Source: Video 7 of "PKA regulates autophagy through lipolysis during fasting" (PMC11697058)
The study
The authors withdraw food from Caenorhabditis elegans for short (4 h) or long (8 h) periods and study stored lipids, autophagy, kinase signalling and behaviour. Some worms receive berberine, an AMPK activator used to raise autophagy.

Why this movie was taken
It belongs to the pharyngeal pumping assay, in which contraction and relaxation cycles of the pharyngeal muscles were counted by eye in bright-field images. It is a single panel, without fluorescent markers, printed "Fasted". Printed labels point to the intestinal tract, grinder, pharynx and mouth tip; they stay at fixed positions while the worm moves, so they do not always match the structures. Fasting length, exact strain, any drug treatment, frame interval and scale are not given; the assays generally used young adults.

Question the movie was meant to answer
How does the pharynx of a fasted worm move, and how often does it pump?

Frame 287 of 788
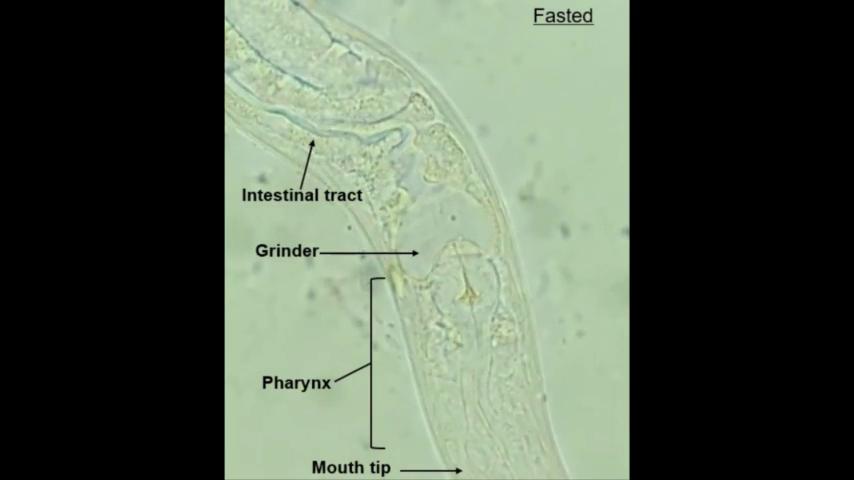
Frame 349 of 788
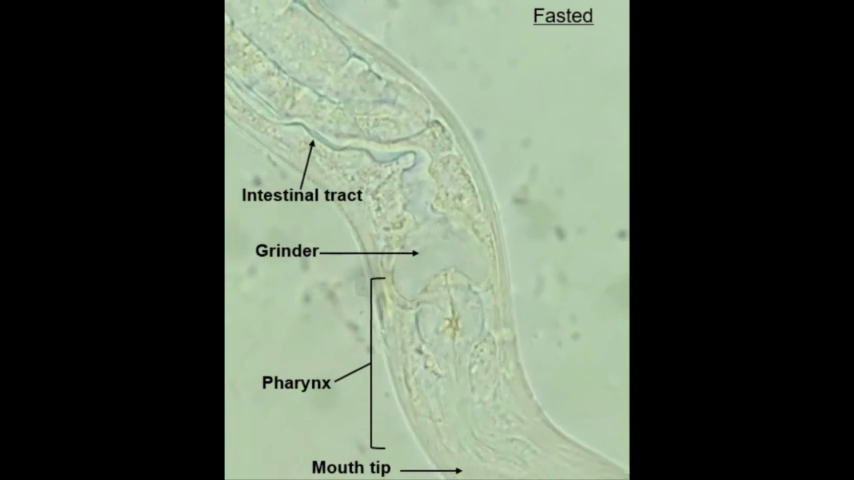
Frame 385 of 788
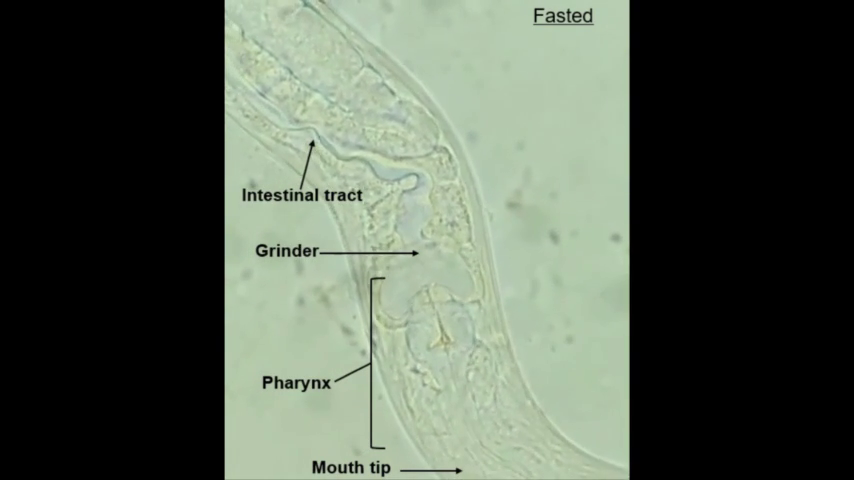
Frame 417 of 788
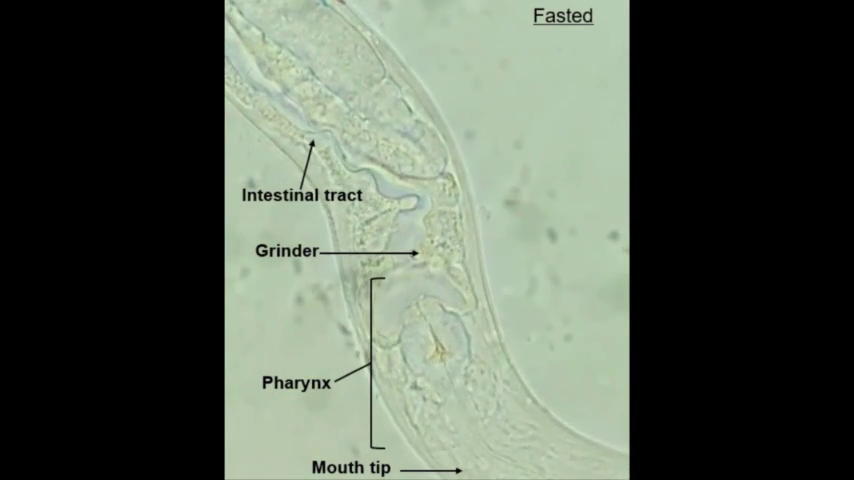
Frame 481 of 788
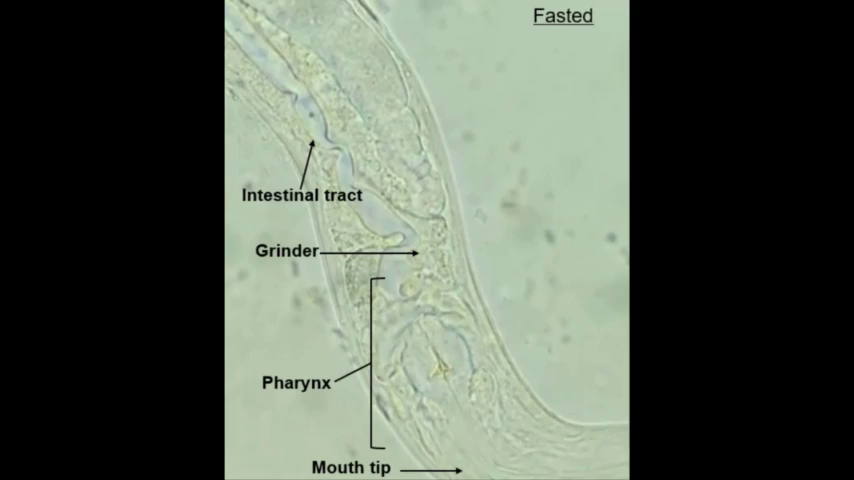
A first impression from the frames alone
Strokes often recur about 32 frames apart, including 348, 380, 412 and 476 (the last about two intervals later), suggesting a preferred interval with skipped beats. The notes call the pumping irregular. Yet the listed strokes (192-225, 277-308, 348-380, 380-412, 552-586, 608-641, 712-744) give seven of eighteen gaps of 31-34 frames, and 412-476 is 64, twice that. The run 348, 380, 412, 476 falls on one 32-frame grid with a single absent beat near 444. Other gaps do not fit (19, 21, 22, 41, 52, 76), so this is a partial pattern found after the fact. If real, it would suggest a slow pacemaker that keeps time while some beats fail to reach the bulb, rather than randomly timed strokes. A periodic codec refresh could also make a small refractile object appear to change, and must be excluded. No conversion to seconds is possible.

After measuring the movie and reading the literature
Hungry worm's swallowing strokes: no steady hidden beat
In one fasted worm, seven of 22 gaps between throat-grinder strokes are about 32 frames long, but the strokes keep no common beat and only two of seven longer gaps are close to a multiple of 32, so a hidden clock with skipped beats is not supported.

What could not be tested comes first: I have one fasted worm, every second frame, non-blind scoring and no electrical recording, and the front of the pharynx is out of view at the claimed skipped beat.

The strokes themselves are real. The grinder, the toothed plates of the rear bulb, lifts and splays for about four frames while the bulb around it stays sharp. I counted 23 strokes. Seven of the 22 gaps are 31-34 frames, and 348, 380, 412 and 476 occur as described.

A continuing clock with missed beats predicts more, and none of it is found. Strokes share no phase at 32 frames (p = 0.31), nor at any other period. Only two of seven long gaps lie near a multiple of 32, as chance allows (p = 0.56), and pairs two or three intervals apart are slightly rarer than after shuffling. A run as neat as the quoted one appears in 16-21% of simulated random series. At the supposed missing beat near 444 the grinder is at rest; the only weak twitch nearby, at 460, is midway between grid points. Across seven predicted missing beats the grinder score is close to rest, with one clear exception during bending. The score runs low for some clear strokes, so faint events are not excluded.

One measurement goes against dismissing the pattern. Seven gaps in one four-frame bin remains unusual after correction for bin width (p 0.044 or 0.010 by null model), though wider bins show no excess. The film contributes to the neatness: the picture changes mainly every fourth frame, and 12 of 13 two-sample strokes begin at the same point in that cycle, so "31-34" is one step. Keyframes are not the cause: likely refreshes at 241, 481 and 721 carry no stroke.

In the fed worm's film, none of eight gaps is 31-34 frames, but feeding state differs, so this is no replicate.

The source paper plots only mean rates, in Fig. 6E; neither supplement's text mentions pumping. Slow irregular pumping in unfed worms is already described (PMC5296638), and skipped pumps are known in light-paced mutants (PMC4585839).

Conclusion, for this worm only (inference): irregular off-food pumping with a modest, after-the-fact cluster of gaps. A preferred interval that restarts with each stroke remains possible; a free-running pacemaker with skipped beats is unlikely. No cause was tested.

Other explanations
1. A preferred interval of about 32 frames that restarts after each stroke. FOR: 7 of 22 gaps. AGAINST: excess seen only at the narrowest bin width, one worm, 0 of 8 fed gaps. About 15%. 
2. A free-running pacemaker with skipped beats. FOR: 348, 380, 412, 476. AGAINST: no grid (p = 0.31), 2 of 7 long gaps, rest at 444, the weak twitch at 460 midway between grid points. Silent beats in nerve or front pharynx are untested. About 3%. 
3. Keyframes creating strokes. AGAINST: likely keyframes every 240 frames miss all 23 strokes, and the grinder plates visibly splay. Under 2%. 
4. Strokes lost between film updates. Untested; brief strokes fill one update, so the gap list may be incomplete. This weakens every timing claim, mine included. 
5. Bending mistaken for strokes (6, 700, 783): removing them does not remove the peak.

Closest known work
PMC5296638 (opened, passages) is nearest: interval histograms with a peak near 174 ms and a heavy tail to several seconds; without food, pauses over 600 ms dominate, and slow irregular pumping in starvation is cited as known. Same: slow irregular pumping off food. Left as new: only the unreplicated cluster near 32 frames; no such slow mode appears in the passages I read. 
PMC4585839 (opened, passages): light-paced egl-19 mutant pharynxes follow only every 2nd or 3rd stimulus; skipped beats, but paced, fast and mutant. 
PMC4791602 (opened, passages): two pacemakers can produce rapid pumping; no off-food skipped-beat statistics seen. 
PMC4875951 (opened, passages): off-food pumping is actively controlled and rises with time; rates only. 
PMC6499512 (opened, passages): no relevant interval data found. 
PMC3659082 (not opened, abstract): pumping falls 50-60% on food removal, then recovers.

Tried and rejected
Image-residual detector: confounded by bending. Template score: incomplete recall, false events on turning. Keyframe explanation: rejected. Period scan, multiples of 32, lags of 32: negative. Bin-width correction, chance of the quoted run, and grinder score at predicted missing beats: they weaken the pattern; the score cannot exclude faint events. Corpus-only pumps: not testable, out of frame. Seven literature searches (two on food and energy dynamics) found no report of this slow mode.

